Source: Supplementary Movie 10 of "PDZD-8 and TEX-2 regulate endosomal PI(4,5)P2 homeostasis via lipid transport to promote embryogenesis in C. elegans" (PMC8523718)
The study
The authors use the one-cell C. elegans embryo to test how four SMP-domain lipid transfer proteins (PDZD-8, TEX-2, TMEM-24, ESYT-2) and two PI(4,5)P2 phosphatases (OCRL-1 and UNC-26/synaptojanin) affect where the lipid PI(4,5)P2 is found in the cell.

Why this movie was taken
It is one of a set that follows single PI(4,5)P2-positive vesicles together with different endosome markers. The embryo is an unc-26 mutant that also lacks all four SMP proteins (QKO) and was treated with ocrl-1 RNAi. Red is mCherry::PH-PLCδ1, a PI(4,5)P2 sensor; green is GFP::RAB-11.1, a recycling endosome marker. Three panels, judged from their colours: green (left), red (middle), merge (right). Live spinning disc confocal, one image every 5 s, 12 frames; the printed clock runs from 0 to 55 (seconds, from the 5 s interval). Stated image size 4.18 x 4.51 µm, which appears to be per panel; no scale bar is visible in the frames seen.

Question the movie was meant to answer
Is the recycling endosome marker found on this vesicle, and how does any association change over time?

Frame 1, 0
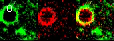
In the one-cell C. elegans embryo, PI(4,5)P2 normally marks the plasma membrane. Membrane taken up by endocytosis usually loses it, because phosphatases such as OCRL-1 and UNC-26/synaptojanin remove its 5-phosphate. SMP-domain proteins work where the ER meets other membranes and are thought to move lipids between them, which could also limit PI(4,5)P2 inside the cell. This embryo lacks all four SMP proteins and UNC-26, and its OCRL-1 is depleted, so clearance should be badly impaired. RAB-11.1 is a small GTPase of recycling endosomes, which return cargo to the cell surface. The movie asks whether a PI(4,5)P2-positive vesicle carries this recycling identity, and whether it keeps it.

At the start, the vesicle already carries both. The PH sensor outlines a closed membrane around a dark lumen, roughly 2 µm across and so large for an endosome, and RAB-11.1 surrounds the same lumen, overlapping the sensor along much of the rim. RAB-11.1 is thicker on two sides and extends beyond the sensor there, perhaps because smaller recycling endosomes are docked or clustered against the vesicle, although a small channel offset could contribute. A nearby RAB-11.1 cluster has little PH signal, so RAB-11.1 compartments are not all PI(4,5)P2-rich. How the vesicle acquired either marker cannot be told from one frame.

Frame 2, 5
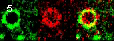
The vesicle keeps both identities over these 5 s: RAB-11.1 still encircles the lumen, and the PI(4,5)P2 sensor still overlaps it along much of the rim. Its diameter stays near 2 µm while it shifts a few tenths of a micrometre, probably jostled by cytoplasmic flow or pulled by the cytoskeleton. The PH rim looks more broken and grainy, but in a signal this noisy one frame does not establish PI(4,5)P2 loss.

RAB-11.1 remains uneven, and its thickest part now lies along a different stretch of the membrane, toward the nearby RAB-11.1 clusters. Attached recycling endosomes could be moving around or exchanging with the vesicle, or the vesicle may have rotated or shifted in focus; no fusion or budding is resolved. The sensor's offset from RAB-11.1 has changed direction, which suggests motion between channel exposures, so the earlier reading of RAB-11.1 extending beyond the sensor as docked endosomes is weaker.

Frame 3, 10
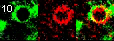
The vesicle moves about 1.3 µm in 5 s, most of its own diameter, while keeping both RAB-11.1 and PI(4,5)P2. This net speed, near 0.25 µm/s, is faster than the jostling seen before. It could reflect motor-driven transport or bulk cytoplasmic flow, and changes in the surrounding RAB-11.1 clusters make those hard to separate.

The PH sensor again outlines a nearly continuous rim around a dark lumen, so the broken rim at clock 5 was probably noise or focus rather than PI(4,5)P2 loss. That persistence fits impaired clearance, although 10 s is too short to prove it.

RAB-11.1 is now thinner along one side of the rim, and on another side merges with a large neighbouring cluster. The vesicle may have met or docked with recycling endosomes there, but mere proximity would look the same, and no fusion is resolved. Because the two rims remain displaced, probably from motion between exposures, single-marker stretches do not establish separate membrane domains.

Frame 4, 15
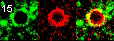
The vesicle slows and partly turns back but keeps both identities. It moves roughly 0.4 to 0.6 µm, less than half its previous step and largely back the way it came, which fits irregular transport, back-and-forth flow or jostling better than a steady motor-driven run. The PH sensor now forms a thick, continuous rim, so PI(4,5)P2 shows no sign of being cleared by 15 s.

RAB-11.1 still surrounds the vesicle, and with the two rims better aligned it overlaps the outer part of the PH rim nearly all the way round, while the inner part is mostly PH alone. Some RAB-11.1 may therefore sit on small recycling endosomes gathered around the vesicle, which partly revives the docking idea. The separation is near the resolution limit, though, and blur could produce it.

The neighbouring RAB-11.1 clusters look smaller and more scattered, having dispersed or left focus. On the side facing one, the PH rim bulges slightly, as at clock 10; this may be attached membrane, but fusion or budding is not resolved.

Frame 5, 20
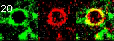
The vesicle has nearly stopped, moving only 0.1 to 0.2 µm, and it still carries both markers at 20 s. The thick PH rim of clock 15 has thinned, but it remains closed and bright; focus or noise could account for this, so PI(4,5)P2 loss is not established.

With little motion to separate the channels, RAB-11.1 forms a thin line coinciding with PH along much of the rim. This favours RAB-11.1 on the vesicle's own membrane there, and weakens the idea that the whole coat is docked endosomes. RAB-11.1 stays thicker on one side, where it joins neighbouring RAB-11.1 material, so local docking remains possible. The earlier PH bulge is no longer distinct.

A large RAB-11.1 cluster has arrived or come into focus about 1 µm away, with PH overlapping only its edge. Faint RAB-11.1 signal lies between it and the vesicle, but no connection is resolved. PH specks within the lumen could be infolded membrane, out-of-focus rim or noise.

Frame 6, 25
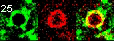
The vesicle keeps both markers at 25 s, but RAB-11.1 becomes patchier around it. RAB-11.1 builds up on one shoulder of the vesicle and, on the side facing the large cluster, forms a short projection, both extending past the PH rim. Elsewhere the two rims align well, so channel offset alone is a poor explanation. These patches are probably PI(4,5)P2-poor recycling endosomes touching or docking; tubules leaving the vesicle would look similar, and no fusion or fission is resolved. Between the patches, RAB-11.1 thins almost to a gap while PH continues, so the sensor does not simply follow RAB-11.1 density.

The vesicle drifts only about 0.3 µm. Its PH rim thickens inward again, as at clock 15, while the RAB-11.1-bounded lumen barely changes. This back-and-forth suggests focus or noise rather than PI(4,5)P2 gain, although infolded membrane is possible. The neighbouring cluster has shifted and now overlaps diffuse PH signal, too weak to establish lipid transfer.

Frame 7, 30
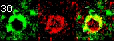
The vesicle still carries both markers at 30 s, but RAB-11.1 is now concentrated in a thick arc over one side. PH overlaps most of this arc, so RAB-11.1 no longer stands clear of the rim as it did on the shoulder at clock 25. Recycling endosome membrane could have flattened against or joined the vesicle there, but rotation or a tilted focal plane could also produce the arc, and no fusion is seen. Opposite it, RAB-11.1 is thin and weak while PH forms a broad, bright patch, again showing that PI(4,5)P2 does not track RAB-11.1 density.

The vesicle moves about 0.5 µm. The short RAB-11.1 projection and the large cluster it faced are no longer distinct, so any contact there was brief or has left focus; detachment, retraction and budding cannot be separated. A separate RAB-11.1 lobe now abuts the flank, partly beyond PH, probably another neighbouring endosome. The PH rim is grainier, without clear PI(4,5)P2 loss.

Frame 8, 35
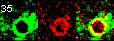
The vesicle now abuts a large mass of RAB-11.1 compartments and still carries both markers at 35 s. It has moved about 0.6 µm, but mostly sideways to the RAB-11.1 cluster seen apart from it at clock 30, so the vesicle's own motion does not account for the contact: RAB-11.1 compartments must have moved in, or come in from another focal plane. RAB-11.1 reaches about 1 µm past the PH rim there, mostly without PH, so these are probably PI(4,5)P2-poor recycling endosomes gathering or docking. The RAB-11.1-bounded lumen keeps its size, which gives no support for a large fusion.

The RAB-11.1 coat is also stronger round the rest of the vesicle, while PH is not. Better focus alone should have raised both, so the vesicle may be recruiting RAB-11.1 or gaining docked RAB-11.1 membrane. The side that was weak at clock 30 is strong again and coincides with PH, so that thinning was not lasting loss of recycling identity.

The PH rim extends a short bump into the mass, overlapping RAB-11.1. It could be a tubule, a tether site or a small attached PI(4,5)P2-positive vesicle. PH bulged toward RAB-11.1 material at clocks 10 and 15 too, but one noisy frame cannot show lipid transfer.

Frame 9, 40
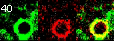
The vesicle now shows its most complete overlap of the two identities so far. RAB-11.1 forms a thick, continuous coat, and PI(4,5)P2 sensor covers most of it all the way round. This strengthens the reading that much of the RAB-11.1 sits on the vesicle's own membrane, and 40 s without loss of the sensor fits impaired PI(4,5)P2 clearance.

The RAB-11.1 mass on the flank has thinned into scattered material while the vesicle moved only about 0.3 µm, yet the coat stays as strong as at clock 35. The compartments therefore dispersed, left focus or partly joined the coat, but the strong coat does not depend on the mass being there. It is now thicker mainly on the side away from the mass and the lumen kept its size, so fusion is not supported; better focus could explain the thickening, since the PH rim is also cleaner and the lumen darker.

The PH bump toward that mass has shrunk to a slight corner, so it was short-lived or left focus. On another side, a broad RAB-11.1 lobe abuts the vesicle, and PH extends partway into it, perhaps a docked endosome sharing some PI(4,5)P2, or simply overlapping membranes.

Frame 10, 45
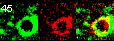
The vesicle presses back against RAB-11.1 compartments on the flank where the mass had thinned at clock 40, and both markers persist at 45 s. It moves about 0.3 to 0.4 µm toward that flank, where RAB-11.1 now forms a thick, continuous band. The quick return of strong RAB-11.1 there makes lasting dispersal at clock 40 unlikely. The RAB-11.1-bounded lumen keeps its size, so a large fusion again lacks support.

The overlap looks less complete because the PH rim lies inside RAB-11.1 on this flank and outside it on the opposite side. That pattern fits motion between exposures better than separating membrane domains: the whole PH ring is displaced by about 0.4 µm. Allowing for that displacement, PH would cover most of the band, so its outer part cannot be called PI(4,5)P2-poor. Much of it could be the vesicle's own membrane, with recycling endosomes touching or docking beyond it.

PH also thickens on the contact flank, and its small corner now projects further into RAB-11.1-positive material. Attached membrane or a tether under tension could cause this, but the rim is angular and noisy, and neither fusion nor PI(4,5)P2 transfer is resolved. The lobe abutting another side at clock 40 is no longer distinct.

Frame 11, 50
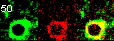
The vesicle moves away from the flank where it met RAB-11.1 compartments, covering about 1 µm in 5 s (roughly 0.2 µm/s), and keeps both markers at 50 s. That is its fastest step since clock 10; motor pulling or cytoplasmic flow could drive it.

The two identities now overlap more completely than at any earlier time, including clock 40. A thick RAB-11.1 shoulder travels with the vesicle, so this membrane is probably attached or part of its coat, while only scattered RAB-11.1 remains beyond that flank. PH covers most of the shoulder. At clock 45 the PH ring was displaced in the direction the vesicle then moved, so realigned channels can explain the better overlap, and PI(4,5)P2 transfer is not needed. The unchanged RAB-11.1-bounded lumen again gives no support for a large fusion, and the coat remains as strong as at clocks 35 to 45.

On another side, a bright PH patch thickens the rim and overlaps RAB-11.1. It could be a small attached PI(4,5)P2-positive vesicle or folded membrane, but it reaches the edge of the view, so its shape is unclear.

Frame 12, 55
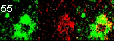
The vesicle's clean ring breaks up in both markers, most simply because it moved or tilted so that the focal plane now grazes its membrane near one end. The RAB-11.1-bounded lumen shifts about 0.8 µm toward the side that carried the shoulder, and shrinks from roughly 1.4 to 0.9 µm with signal inside it, its first large size change. Vesicle collapse, deformation or fission could look similar, and no later frame can decide.

PH becomes a dimmer, patchy field, and its total signal falls by roughly a third, below anything earlier, while RAB-11.1 does not fall in the same way. Grazing focus could treat the thinner PH rim more harshly than the thick RAB-11.1 coat, so PI(4,5)P2 loss is possible but not shown by this one frame.

The RAB-11.1 shoulder is probably now the compact, roughly 1 µm mass beside the lumen. PH overlaps much of it, so it may be a docked endosome, or vesicle membrane seen face-on. RAB-11.1 on the opposite side has little PH, but PH is displaced in the direction of movement, so motion between exposures could explain this.

Across 55 s, RAB-11.1 stays associated with the PI(4,5)P2-positive vesicle, growing stronger in the second half while its distribution keeps changing. Neither marker is gone in this final frame.

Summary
In the one-cell C. elegans embryo, PI(4,5)P2 normally marks the plasma membrane, and phosphatases and lipid transfer proteins are thought to limit it on internal membranes. With UNC-26 and all four SMP proteins absent and OCRL-1 depleted, a vesicle about 2 µm across carries PI(4,5)P2 and is surrounded by the recycling endosome marker RAB-11.1 from clock 0. It keeps both through clock 50 while alternating between small shifts, a partial reversal at clock 15, and larger steps, near 0.25 µm/s at clock 10 and 0.2 µm/s at clock 50. RAB-11.1 is redistributed around it: an arc on one side at clock 30, contact with a large, mostly PI(4,5)P2-poor RAB-11.1 mass at 35, and a thick continuous coat at 40 and 50. The coat is also stronger from clock 35 to 50 than before, while the PI(4,5)P2 sensor shows no matching rise. The RAB-11.1-bounded lumen narrows only slightly as the coat thickens, giving no support for a large fusion. At clock 55 both rings break up and PH dims, probably because the focal plane grazes the membrane, though deformation, fission or some PI(4,5)P2 loss remains possible.

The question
Largely answered for this vesicle. RAB-11.1 is associated with it in every frame. Clocks 20, 40 and 50 show this best: the PH sensor and RAB-11.1 coincide along much of the rim, so at least some RAB-11.1 probably sits on the vesicle's own membrane. The association persists and strengthens: RAB-11.1 around the rim averages about a third brighter at clocks 35 to 50 than at 0 to 25, without a matching rise in PH or in RAB-11.1 elsewhere in the view. The brightest signal is clipped, so the true gain may be larger. Recruitment onto the vesicle, docked recycling endosomes or a change of plane could each contribute. Its pattern also changes: patchy at 25, one-sided at 30, most complete at 50 and disrupted at 55. Because both markers are present at clock 0, the movie cannot show how or in what order they arrived. Carrying both need not itself be abnormal, since recycling endosomes in the worm intestine are enriched in PI(4,5)P2 (PMC4894640). One vesicle, a single plane, no control and motion between exposures limit the reading, and clock 55 cannot establish the vesicle's fate.

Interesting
First, RAB-11.1 compartments repeatedly gather against the vesicle (clock 10, 35, 45), the coat is stronger from 35, and a shoulder moves with it at 50. This could mean tethering or small-scale membrane exchange that adds recycling identity. Confidence in contact and in the stronger coat is moderate, in fusion low. Fast volumetric imaging and photobleaching of the vesicle's RAB-11.1 would distinguish attachment, recruitment and crowding.

Second, RAB-11.1 thins along part of the rim where PI(4,5)P2 sensor stays strong (clock 25, 30), then returns by 35. RAB-11.1 may occupy shifting domains not set by PI(4,5)P2 level. Confidence is low, since rotation or focus could mimic this. Simultaneous two-channel volumes, with a general membrane marker, would test it.

Third, short PI(4,5)P2-positive projections appear toward RAB-11.1 material (clock 10, 15, 35, 45). They could be tubules, tethered membrane or small attached vesicles. Confidence is low because the signal is noisy. Super-resolution or correlative electron microscopy could resolve them, and disrupting microtubules or dynein would test whether pulling forms them.

